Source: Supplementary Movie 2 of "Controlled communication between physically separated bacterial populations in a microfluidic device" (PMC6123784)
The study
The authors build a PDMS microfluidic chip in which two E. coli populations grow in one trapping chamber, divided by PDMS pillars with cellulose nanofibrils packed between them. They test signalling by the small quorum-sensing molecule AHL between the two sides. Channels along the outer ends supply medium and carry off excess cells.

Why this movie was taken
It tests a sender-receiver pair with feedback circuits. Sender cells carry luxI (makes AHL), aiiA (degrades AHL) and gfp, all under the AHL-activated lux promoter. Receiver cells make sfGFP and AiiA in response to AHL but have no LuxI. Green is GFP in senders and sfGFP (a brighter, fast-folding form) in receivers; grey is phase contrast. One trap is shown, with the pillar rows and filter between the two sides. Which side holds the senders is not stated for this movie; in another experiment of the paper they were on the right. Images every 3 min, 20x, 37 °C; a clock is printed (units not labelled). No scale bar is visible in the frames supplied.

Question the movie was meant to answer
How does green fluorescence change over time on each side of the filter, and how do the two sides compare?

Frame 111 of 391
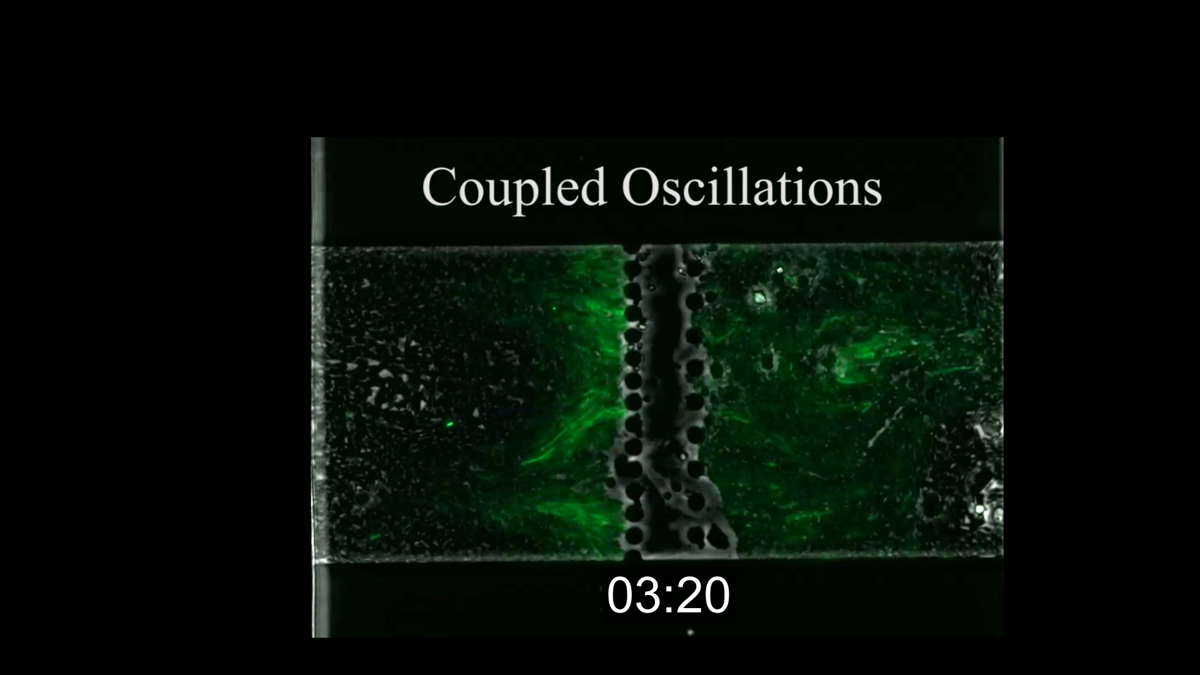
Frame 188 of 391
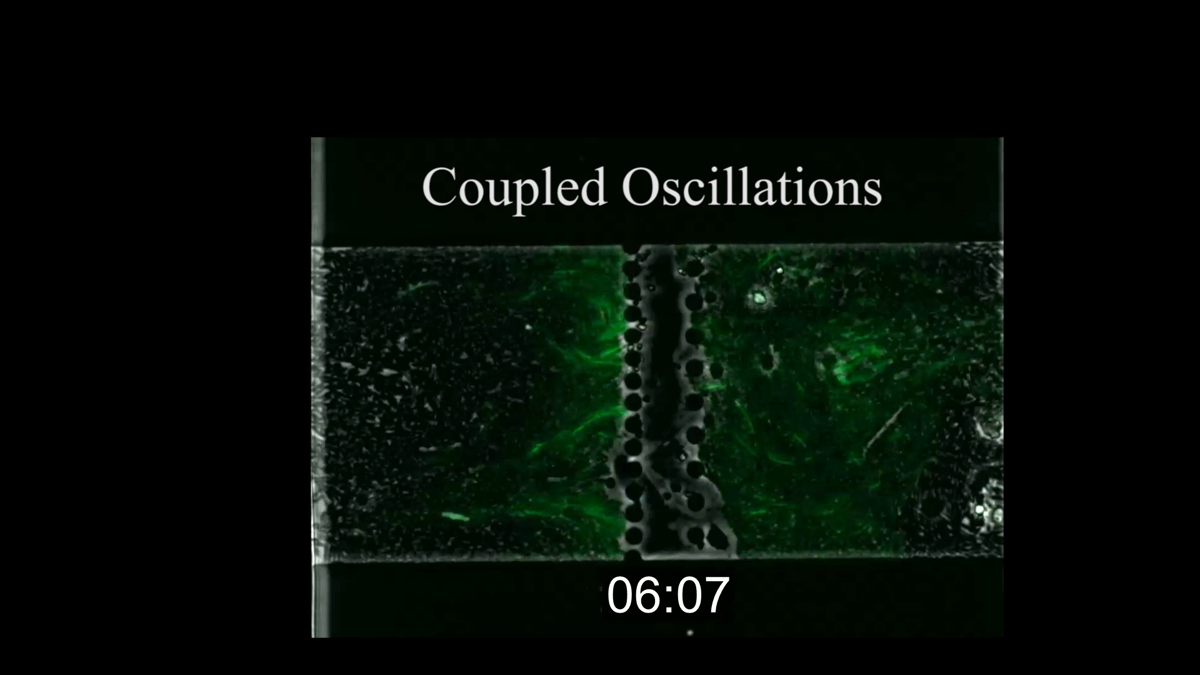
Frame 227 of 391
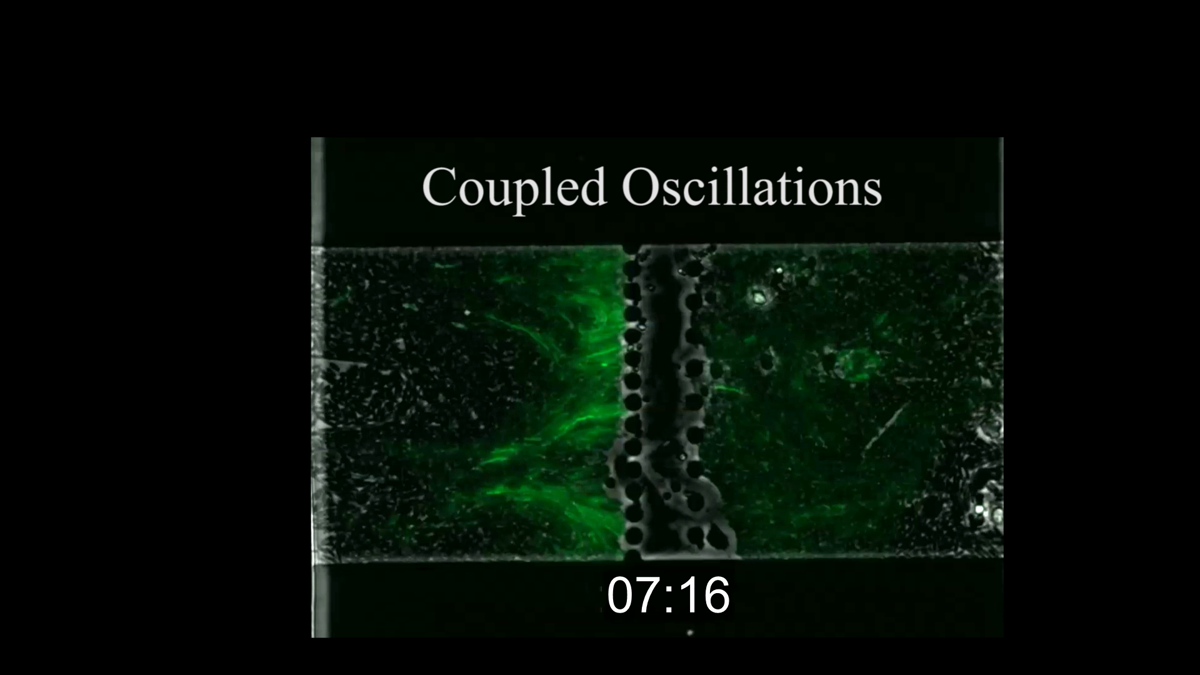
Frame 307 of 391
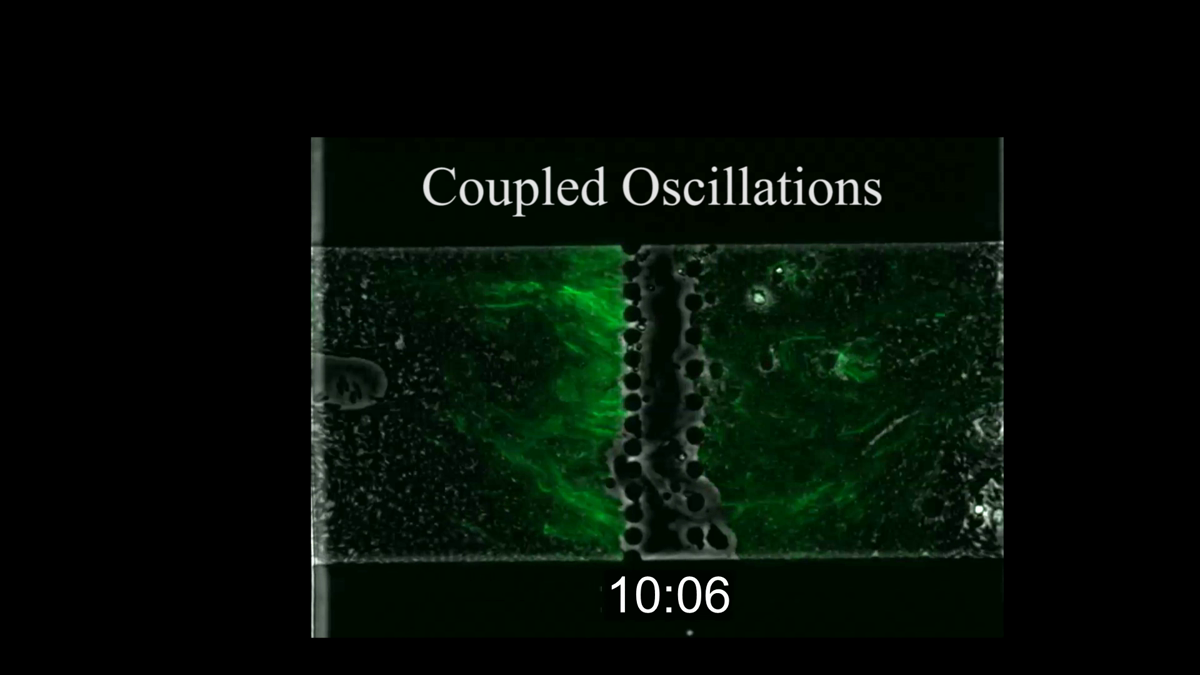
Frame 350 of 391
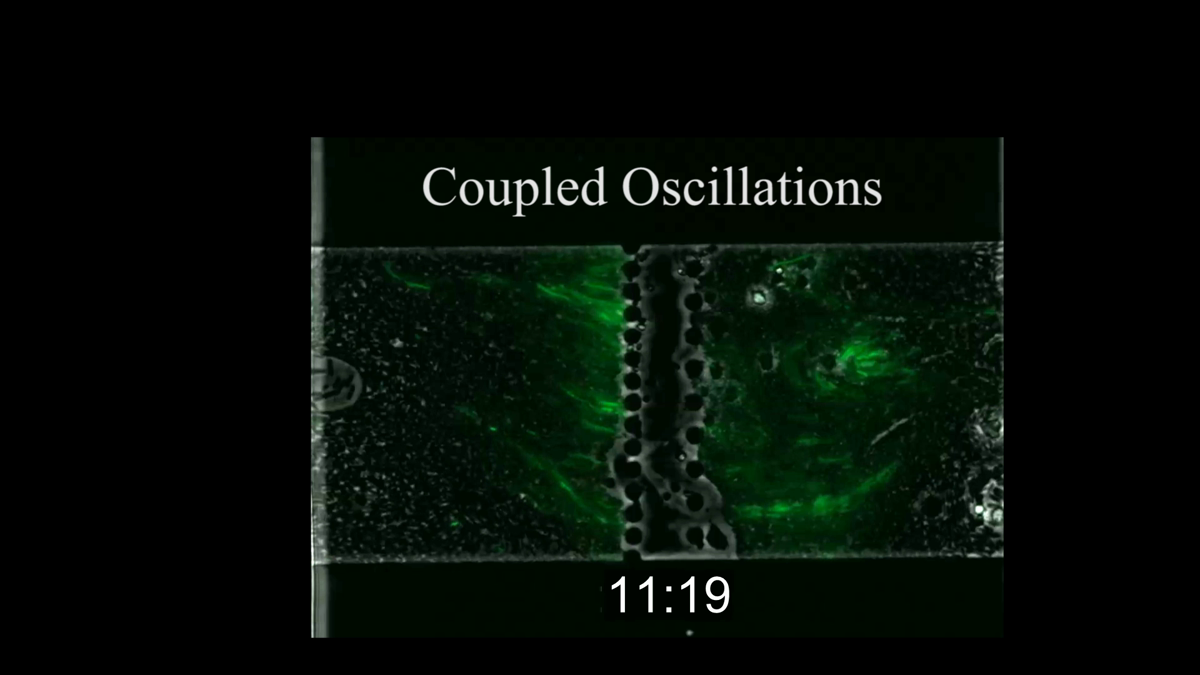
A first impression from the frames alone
The patch behind the obstacle emerges over cycles and is internally patchy, so shelter alone may not explain it. Seen: the wake is not special at the first peak (frames 20-23), stands out by frames 90-101, and then stays lit through troughs (111, 157, 190, 235) and re-lights early (279, 313, 350). The obstacle is there from the start. Late in the movie only narrow arms of the wake are lit, beside dark sheltered neighbours (frames 379-390), and one bright strand lies on the obstacle's other flank. Inference: slow cell movement may have trapped and enriched a variant with high expression or a low threshold. If so, an obstacle selects which cells set the rhythm as well as holding AHL. The notes attributed the patch mainly to retained AHL.

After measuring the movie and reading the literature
Sheltered bacterial patch shifts from late to early
In one trap over about eleven hours, a roughly 10-micrometre patch of signal-sending bacteria behind a small obstacle went from lighting up slightly later than its side to about four minutes earlier in each of the last four pulses, for a reason the movie cannot decide.

What the idea needs most could not be done: no genotypes, no second obstacle trap, and the test for inheritance in departing cells was inconclusive. A test of whether the same bright pattern re-lights came out mostly against it: a trough's own next peak was its best match in 3 of 9 cycles. So the cause is untested.

What is seen is one wake in one trap. The sender side pulses ten times, about every 67 min. Behind the second interior obstacle cells linger over ~10 um (persistence 0.78-0.84 against 0.40-0.57 nearby). The first reader's brightness story holds only partly. At peaks the wake is ordinary once (0.89 of field) and brighter at 9 of 9 later peaks. At troughs it is already among the brightest boxes the first time, shows no trend and nearly vanishes at frame 270. Filming began near 8 h, after earlier pulses, so this says nothing about the culture's first cycle.

Timing does change. Against the whole side the wake leads in 7 of 9 rises and in the last 4 of 4, moving from +1.0 min (first three) to -3.4 min (last three). None of 246 boxes elsewhere advanced as much or ended as early. The lead is about one imaging interval, and the initial lag varies with method: +1.0 here, +5.6 min by Fourier fit against the field.

Shelter alone fits poorly: it was there before the lead, the first obstacle's wake and the top cluster are slow yet not early, and AHL should cross the wake in ~0.1 s (inference). But those controls are imperfect, the bright pattern is largely fixed in place in cycles 2-5, and the adjacent upstream tile also becomes early, which suits a local environment. An obstacle-free area near y 490 becomes early too. Leftover GFP in slow-growing cells could explain early cycles and contribute later, though the wake's minimum precedes the field's in the last 4 of 4 troughs.

I favour a changed internal state of retained cells (45%), with a heritable variant at 12%.

The paper reports only means over trap areas. The nearest paper opened, PMC10761857, already describes stagnant pores as signalling hot spots; what remains is the late-to-early switch within a clock, seen once. The parent-oscillator paper could not be read.

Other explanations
1. AHL shelter, 25%. For: slowest interior area; place-fixed pattern in cycles 2-5; adjacent tile also early; PMC10761857 states stagnant regions promote autoinducer build-up. Against: shelter present from the start without a lead; other slow spots not early; fast AHL diffusion; obstacle-free leader. The other spots are smaller or elsewhere, so imperfect controls.
2. Slow growth or slow degradation leaving leftover GFP, 25% as the main cause, overlapping the non-heritable form of the best explanation. For: LAA-tagged GFP and LuxI; slower wake decay in some cycles, especially 1-2. Against as sole cause: wake minimum is 3-6 min before the field minimum in 4 of the last 4 troughs, although leftover brightness plus an equal rise can also mimic an early half-rise.
3. Region-wide change of flow, crowding or nutrient, 20%. For: below and far boxes also advance (by 4.0 and 7.9 min on the Fourier measure); lower side becomes early late. Against: 0 of 246 boxes advance as much as the wake.
4. Display, focus, saturation, under 5%.
The percentages overlap and are judgements.

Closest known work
Nearest opened: PMC10761857 (passages). Same: sheltered dead-end pores build up autoinducer and become hot spots. Differs: AI-2, chemotaxis, no genetic clock. Left as new: in one trap, a sheltered patch changing its rank from late to earliest over cycles.
PMC4726700 (opened, passages): AHL receivers contain subpopulations with distinct, including late, induction. Differs: no oscillator, no obstacle.
PMC6123784 (opened): the source; side means only.
Abstract only: PMC10718426 and PMC13674858 (lineage takeover in open microchannels), PMC5030672 (quorum sensing under flow).
PMC2838179 (Danino et al. 2010, parent oscillator): tried, not in the open collection. It may describe spatial firing origins, so novelty is unsettled.

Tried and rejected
Progressive trough brightening: rejected (rho 0.12 and 0.35). General rule that slow places are early: weak (rho -0.08 to -0.36). Inheritance in leaving cells: inconclusive, at or below null by 18 min in most rows. Cell-specific memory over all cycles: not supported (own peak best in 3 of 9). The first 'below' box contains a static rod, so its cross-cycle textures were dropped and a rod-free box used. Saturation and focus: no artefact. Ten literature searches gave no trapped-variant or obstacle pacemaker in a bacterial clock.

